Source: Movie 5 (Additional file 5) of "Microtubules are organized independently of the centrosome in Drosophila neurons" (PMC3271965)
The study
The authors work on neurons in living Drosophila embryos and larvae. They ask whether the centriole, the core of the centrosome, has a role in organizing microtubules in neurons, using live imaging, mutants and laser ablation.

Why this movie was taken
It is part of the tests of where microtubules grow in the cell body, here after injury. The cell is a ddaE sensory neuron in a living larva whose axon was cut with a pulsed UV laser; it was filmed 24 hours later on a confocal microscope. EB1-GFP (green) binds growing microtubule plus ends, which can appear as small moving spots (comets) over diffuse signal. RFP-Fzr (red) marks the centriole. Left panel: colour view, with a white arrow labelled "site of axon severing". Right panel: the same field in inverted greyscale (dark = signal; which channels are included is not stated); the red arrow at the start marks the centriole, going by the matching figure. Printed clock 0 to 72.45 s. Scale bar 10 µm.

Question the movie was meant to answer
Where in the cell body do growing microtubule ends appear and move after axon injury, and how does this relate to the position of the centriole?

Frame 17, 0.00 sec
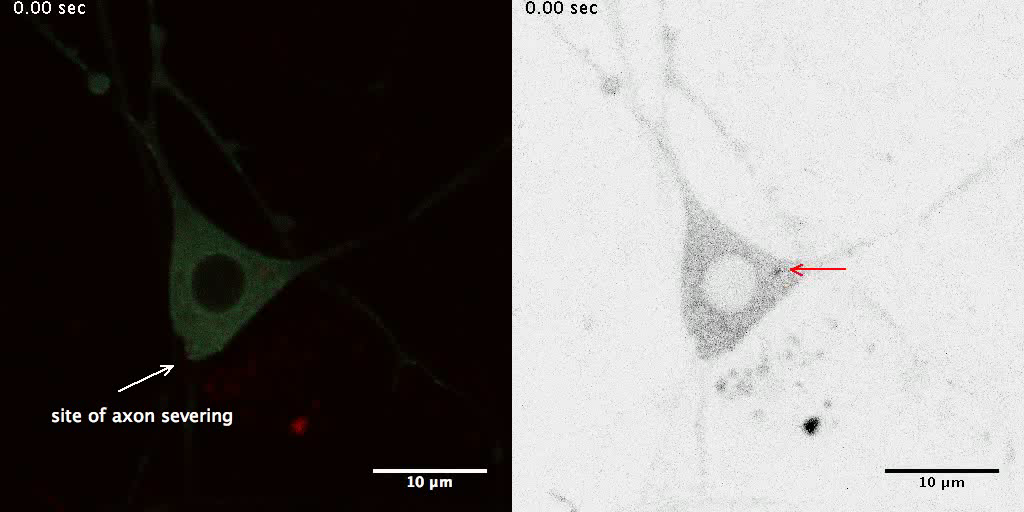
The ddaE neuron is a larval body-wall sensory cell whose soma sends out branched dendrites and one axon, all relying on microtubules for support and transport. In fly neurons, earlier work shows axonal microtubules mostly pointing plus-end-out and dendritic ones mostly minus-end-out. In many dividing animal cells the centrosome nucleates microtubules, so growing plus ends fan out from it; whether the centriole keeps that role in a neuron is the issue here. Axon injury makes a demanding test, because da neurons are known from other work to increase microtubule dynamics after axotomy.

Twenty-four hours after the cut, this soma is intact, with a smooth outline, a round nucleus largely free of EB1-GFP, and dendrites still attached. It ends bluntly where the axon was severed, with no obvious regrown axon; a faint process beyond could be a remnant or a neighbour's fibre. The centriole, marked by RFP-Fzr, lies between the nucleus and the base of the side dendrite, well away from the stump. The much brighter spot outside the cell is not this centriole. EB1-GFP is mostly diffuse, without an obvious aster around the centriole, but one still image cannot show where plus ends start or travel.

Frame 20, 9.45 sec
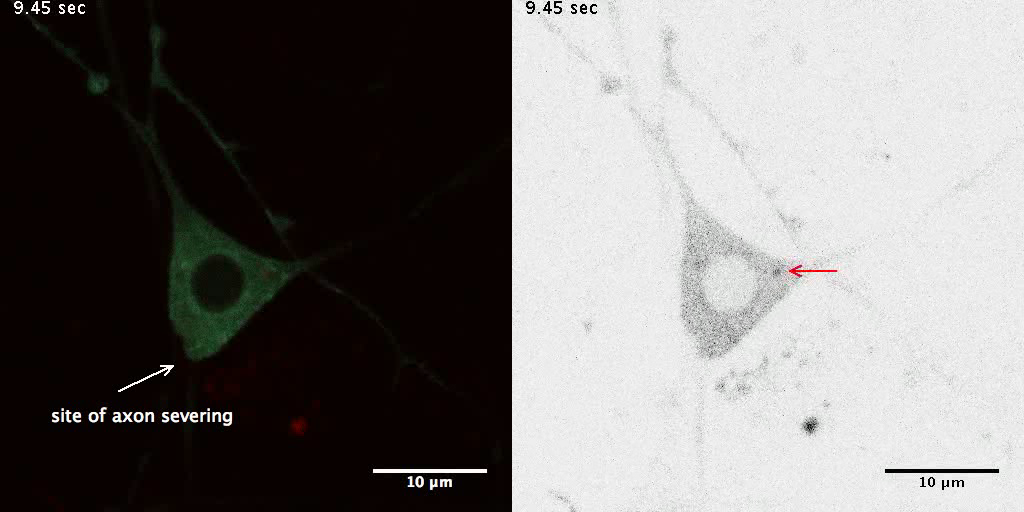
EB1-GFP is becoming patchier in the cytoplasm, with small brighter spots along the far side of the nucleus from the centriole and toward the axon stump. Some may be microtubule plus ends growing in the cell body, but none can yet be followed along a convincing track. In fly neurons, comets typically move about 0.1 to 0.2 µm per second, so a plus end would advance only 1 to 2 µm in this time, little enough to be hidden by the diffuse, unbound EB1-GFP. The soma's EB1-GFP also rises by about a quarter in a single frame at 6.3 s, with the nucleus brightening too and no matching rise in the RFP-Fzr channel, so a focus or display change explains this better than a burst of microtubule growth.

Outside the soma, a probable plus end is already moving. In the thin fibre that crosses the side dendrite's base, a spot on the far stretch shifts roughly 2 µm toward the soma, about 0.2 µm per second. The fibre may belong to this cell or a neighbour.

The centriole stays in place near the base of the side dendrite, with no repeated outward stream of spots from it. This is weak evidence against a dominant nucleation centre there, because spots could be missed. The soma and blunt stump keep their shape.

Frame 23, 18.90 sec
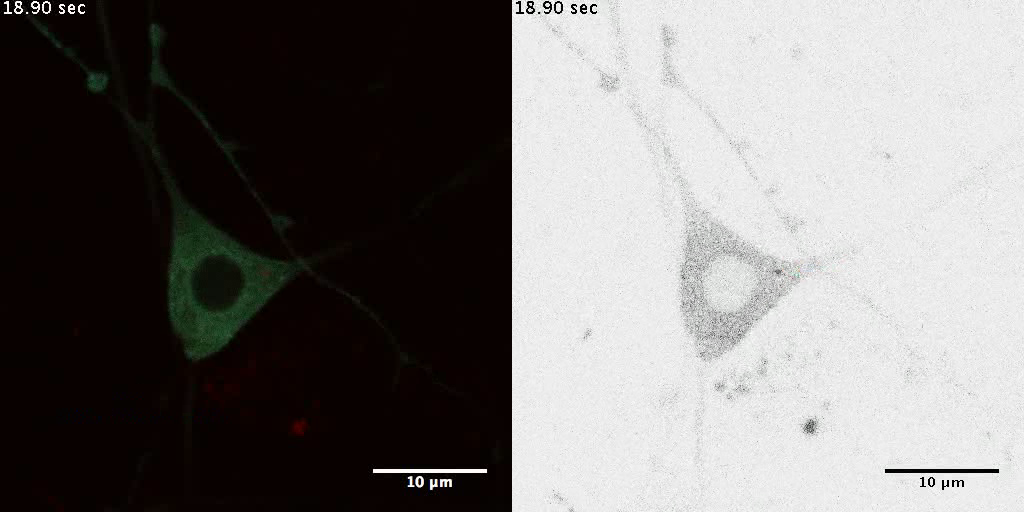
Microtubule growth is now visible outside the soma, while inside it no site of growth has become focused. In the thin fibre crossing the side dendrite's base, at least three EB1-GFP spots shift steadily. On the far stretch one moves outward, away from the soma, at about 0.2 µm per second. On the stretch between the crossing and the branch point beside the long dendrite, one runs toward the branch point at about 0.2 µm per second and another runs the opposite way at about 0.3. Straight runs in both directions suggest plus ends growing on microtubules of both orientations, although cargo carrying the signal cannot be excluded. The fibre seems to join the long dendrite at its branch point, but its parent cell is uncertain.

In the soma, EB1-GFP stays mottled. The small spots noted earlier on the far side of the nucleus and toward the stump change from moment to moment without forming a clear track. Plus ends could still be growing unseen, because the soma is thick, unbound EB1-GFP is abundant and plus ends can leave the focal plane.

The RFP-Fzr-marked centriole remains near the base of the side dendrite, with no EB1-GFP aster or outward stream around it. This again argues only weakly against a dominant nucleation centre. The stump neither extends nor retracts visibly, as expected over seconds, since axon regrowth takes hours.

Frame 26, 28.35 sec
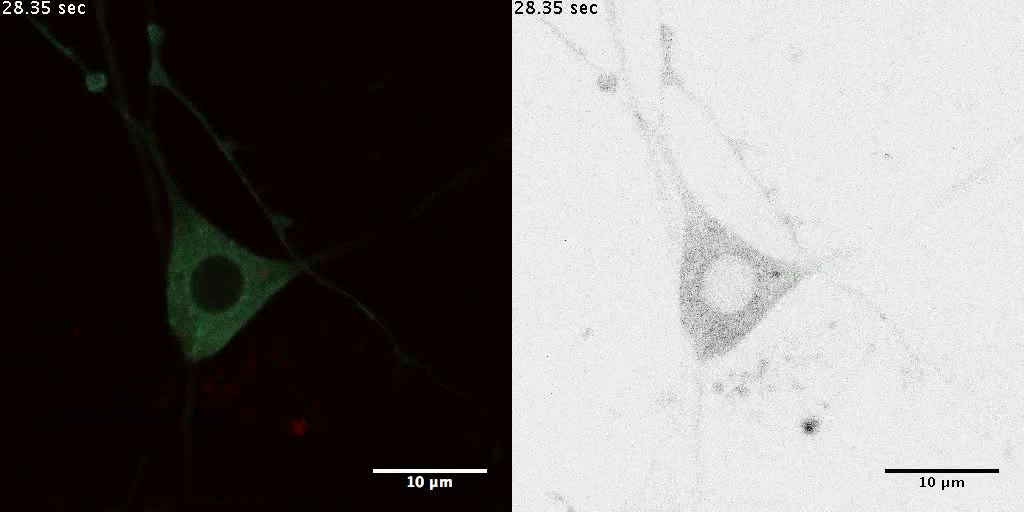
The cell body still shows no focused site of microtubule growth. EB1-GFP stays mottled throughout the cytoplasm, and brief bright spots between the nucleus and the stump cannot be linked into convincing tracks. The RFP-Fzr-marked centriole holds its place near the side dendrite's base, with no outward stream of spots around it. The soma and stump keep their shape.

The best evidence for growing plus ends still lies in the thin fibre that crosses the side dendrite's base. The spot on its far stretch keeps moving away from the soma, covering about 1.8 µm in these 9.45 s at 0.2 µm per second, close to typical fly-neuron comet speeds. A second spot passes the crossing and runs the other way, toward the branch point beside the long dendrite, advancing about 2.5 µm at roughly 0.27 µm per second. Because both runs are long and steady, noise is unlikely, and the fibre probably holds growing microtubules of both orientations. The fibre may belong to another neuron, so this says little about the centriole, but it shows that moving spots can be detected at this exposure where unbound EB1-GFP is sparse. In the thicker soma, plus ends could still be hidden.

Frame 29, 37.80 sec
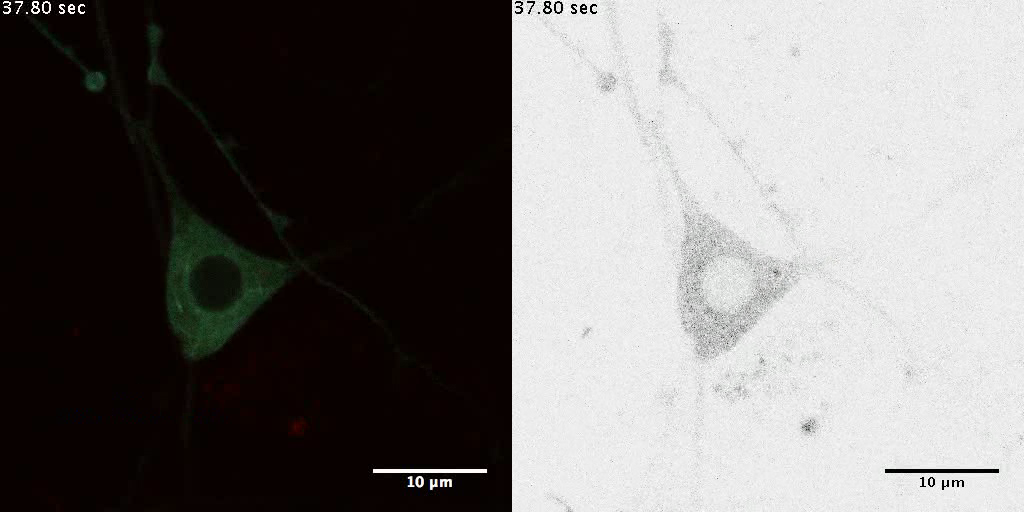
Growing microtubule ends in the soma now have a better, still unproven, candidate. By the end of the interval, EB1-GFP forms short thin streaks between the nucleus and the cell edge opposite the centriole, running roughly along the nuclear margin. The brightest is clear from 34.65 s and advances about 0.4 µm toward the stump side in the next 3 seconds. Fainter spots lie on the same arc as far back as about 19 to 25 s; joined up, they give about 0.17 µm per second, as a comet would, but the track is nearly lost around 28 to 31 s. It lies about 8 µm from the centriole. If it is a comet, a plus end grows well away from the centriole and past the nucleus rather than outward from the centriole, though where its microtubule was nucleated is unseen. A second streak, hugging the nucleus, hardly moves, so EB1-GFP weakly coating a bundle remains possible there.

The RFP-Fzr-marked centriole stays put, and EB1-GFP forms no radial array around it.

In the crossing fibre, the outward spot advances a further 0.8 µm or so in about 6 seconds, then fades. Two others run toward the branch point beside the long dendrite at roughly 0.3 µm per second, so growth in both directions continues. The soma and stump are unchanged.

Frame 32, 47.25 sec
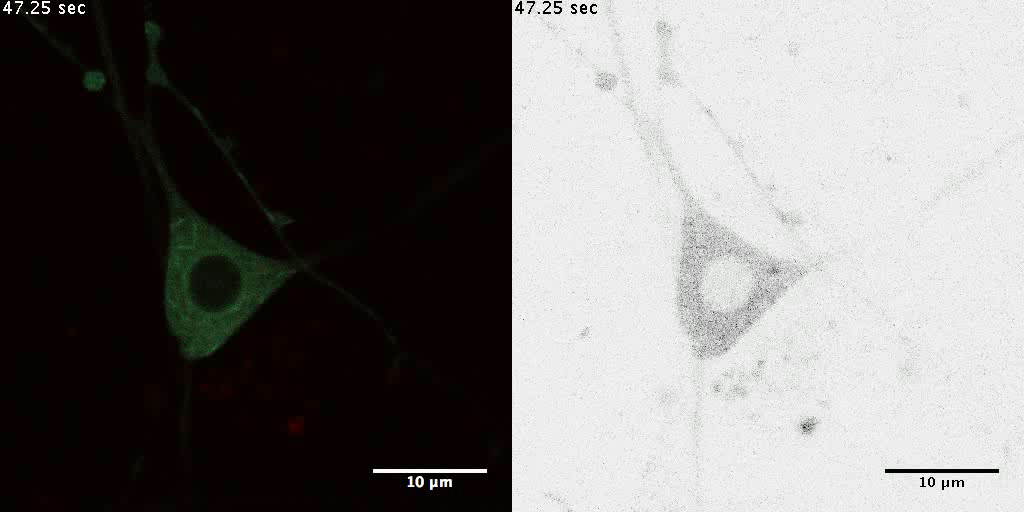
The candidate plus end beside the nucleus, opposite the centriole, outlasts its first appearance. At 40.95 s its EB1-GFP streak is fainter but lies a further 0.5 µm or so along the same arc toward the stump side, and at 44.10 s only a weak trace remains. This slow shift along a curved path fits a plus end growing past the nucleus and leaving focus better than noise, but it is one faint track and its origin is unseen.

By the end of the interval, short EB1-GFP lines appear in the cytoplasm between the nucleus and the base of the long dendrite. Their right-angled outline looks like compression edges, and the RFP-Fzr panel, which carries a faint copy of the moving EB1-GFP spots, shows no clear counterpart, so they should not be counted as comets.

The RFP-Fzr-marked centriole stays near the side dendrite's base, several micrometres away, and no train of spots links it to the streak. In the crossing fibre, two spots run toward the branch point beside the long dendrite, covering roughly 3.5 to 4 µm each, while another moves slowly outward on the far stretch. The stump is unchanged.

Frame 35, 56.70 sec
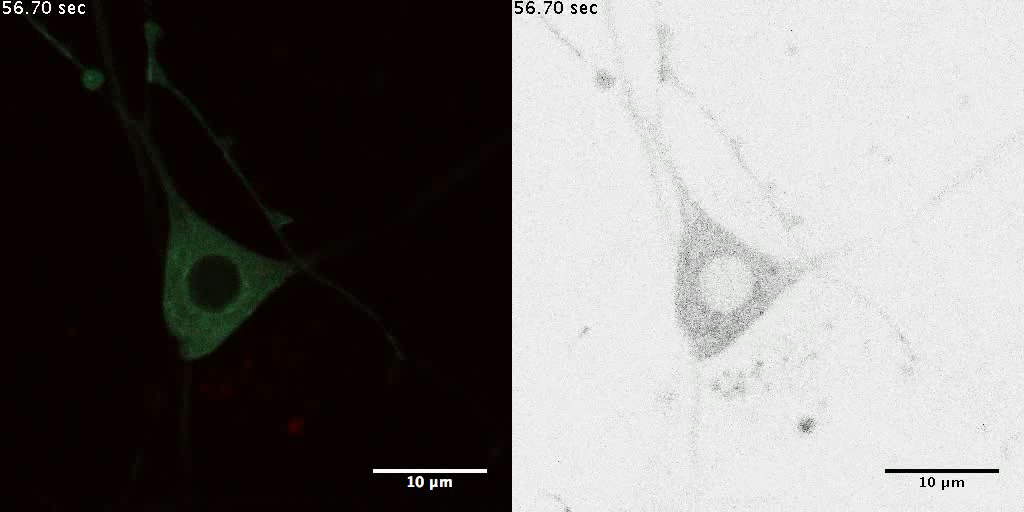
The injured soma shows no microtubule growth that can be tracked in this interval. The right-angled EB1-GFP lines near the base of the long dendrite weaken in place over several seconds without moving, which supports reading them as image compression rather than comets. EB1-GFP elsewhere in the cytoplasm stays mottled.

The RFP-Fzr-marked centriole holds its place near the side dendrite's base. Its spot looks briefly elongated about 3 seconds in, then dims and partly recovers. A plus end passing close by could do this, but so could noise or a small focus change, and no spot moves outward from it afterwards. This again argues only weakly against a dominant nucleation centre.

In the crossing fibre, growth in both directions continues. The outward spot on the far stretch reaches the side twig there at about 50 s. At about 53 s a spot starts back from the same place toward the soma, a new plus end or a reversing cargo. Nearer the branch point, the two earlier spots keep running toward it at about 0.3 µm per second. In the thin process beyond the long dendrite, a spot also begins to move toward the rounded swelling, so its sharpening reflects moving EB1-GFP at least in part. The stump is unchanged.

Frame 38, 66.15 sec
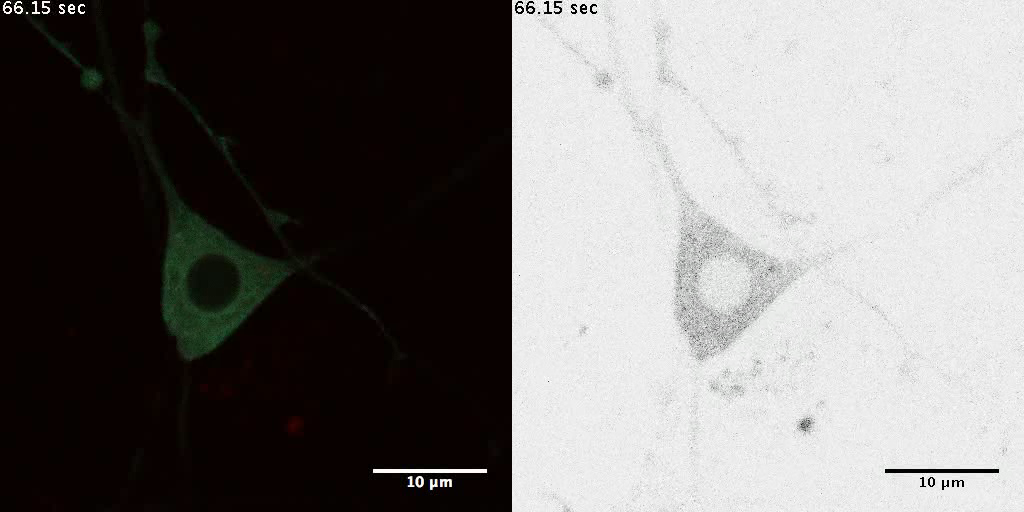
The clearest growing microtubule end so far appears outside the injured soma, in the fibre crossing the side dendrite's base. A small EB1-GFP spot on its far stretch shifts in the same direction in each successive frame, covering roughly 3.5 µm toward the soma in 9.45 s. That steady run is hard to explain as noise. Its speed, about 0.35 µm per second, exceeds the comet range I gave earlier, so cargo carrying the signal remains possible. On the stretch nearer the branch point, another spot moves the opposite way at about 0.3 to 0.4 µm per second. With the long runs seen earlier in each direction, this makes microtubules of both orientations the likeliest reading, if the spots are plus ends. The fibre may belong to another neuron, so they do not bear on this centriole.

In the thin process beyond the long dendrite, a spot continues toward the rounded swelling, in the direction of the soma, at a similar speed.

In the soma, EB1-GFP stays mottled with no trackable plus ends. The RFP-Fzr-marked centriole wavers in shape but holds its place, with no spots streaming from it. The stump is unchanged. Detecting moving spots in thin cytoplasm does not rule out comets hidden in the thicker soma.

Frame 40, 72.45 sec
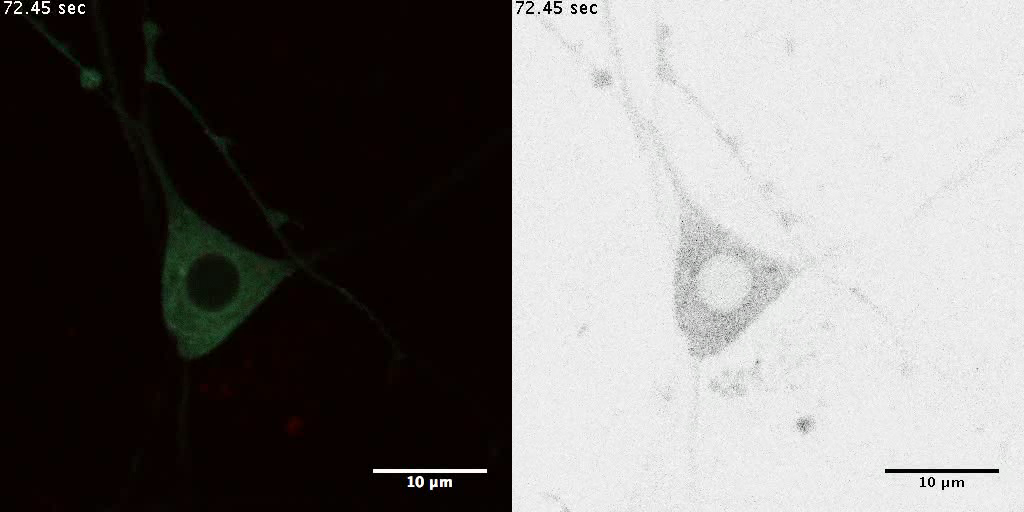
Microtubule growth in the injured soma still shows no centriole-centred pattern as the recording ends. In the last frame, EB1-GFP forms a bright spot and short curved streaks beside the nucleus, on the sides facing away from the centriole. The spot is probably a real concentration of EB1-GFP, because a faint copy of it shows in the RFP-Fzr panel. It lies at a point on the nuclear margin where EB1-GFP also brightened at about 31 to 38 s and again near 57 s. That could be a site from which plus ends repeatedly emerge, or simply a denser patch coming in and out of focus. The curved streaks have no clear counterpart, and nothing here forms a track, so origin and direction stay unknown. The RFP-Fzr-marked centriole wavers in brightness but keeps its position, with no outgoing stream.

The spot in the crossing fibre continues toward the soma, advancing about 1 µm in the final 3 seconds. This sustained movement strengthens the case for directed motion, by either a fast plus end or motor-driven cargo. The fibre's uncertain identity still prevents linking it to this centriole.

The stump is unchanged. Overall, the movie is compatible with nucleation dispersed through the soma, but too few plus ends are resolvable there to exclude a contribution from the centriole.

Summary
The injured ddaE soma relies on new microtubule growth to support its remaining dendrites and any repair. EB1-GFP reports growing plus ends, but much of it is unbound and fills the soma diffusely. At 0 s, 24 h after the cut, the soma is intact and ends in a blunt stump, with dendrites attached. The RFP-Fzr-marked centriole lies between the nucleus and the side dendrite's base. It keeps that position through 72.45 s while its signal varies and slowly weakens, as bleaching or a focus change would cause.

EB1-GFP becomes mottled from about 6 s, partly through a focus or display change. The best soma candidate is a streak on the side of the nucleus opposite the centriole, bright from 34.65 to 40.95 s, which shifts toward the stump side at roughly 0.15 µm per second. Lines near the long dendrite's base at 47.25 s are probably compression edges. A spot brightens beside the nucleus at 72.45 s. The clearest growth is in the crossing fibre, where spots run steadily in both directions through nearly the whole recording, at about 0.2 to 0.4 µm per second. The stump does not extend, as expected over so short a time.

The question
The movie answers this only partly. Possible plus ends appear in the soma away from the centriole, most plainly the streak at 34.65 to 40.95 s, about 8 µm from it. Fainter spots extend its path back to about 19 to 25 s, giving 0.17 µm per second along the nuclear margin, neither starting at the centriole nor radiating from it. No aster or stream of EB1-GFP spots surrounds the centriole in any frame, so there is no evidence that it dominates microtubule growth 24 h after injury. One faint track does not show nucleation sites, and plus ends grow away from their origin. Dispersed growth fits best, but a centriolar contribution hidden by diffuse EB1-GFP or lying out of focus cannot be excluded. In uninjured class I da neurons, other work finds comets emerging from somatic Golgi stacks and from other sites (PMC7394546), a possible source here that this movie cannot test.

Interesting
1. Spots move both ways in the crossing fibre. In the same study's uninjured ddaE dendrite movie, nearly all run toward the soma, at about 0.1 to 0.2 µm per second. Mixed directions could mean mixed polarity in a dendrite of this cell: ddaE cut near the soma can regrow an axon from a dendrite, and in the related ddaC neuron dendrite polarity has changed by 24 h (PMC5561650). The fibre could instead be a neighbour's, or some spots cargo. I am confident of both directions, not of the cause. Faster imaging, with the fibre traced to its cell before and after the cut, would test this.

2. A thin process meets or passes beneath the stump throughout. Severed distal axons usually degenerate within a day, so it could be a new outgrowth, a surviving remnant or a neighbour's fibre. My confidence in any one is low. Single-cell labelling, with z-stacks before and after the cut, would decide.

3. A rounded swelling persists on a process that seems to join the long dendrite. Spots on that process run toward the swelling, in the direction of the soma, as plus ends do in fly dendrites. It could be an injury-related bead with stalled transport, or a normal varicosity. I am sure it persists, but not of its cause. Imaging before and after the cut, with uninjured controls and a mitochondrial or vesicle marker, would help.

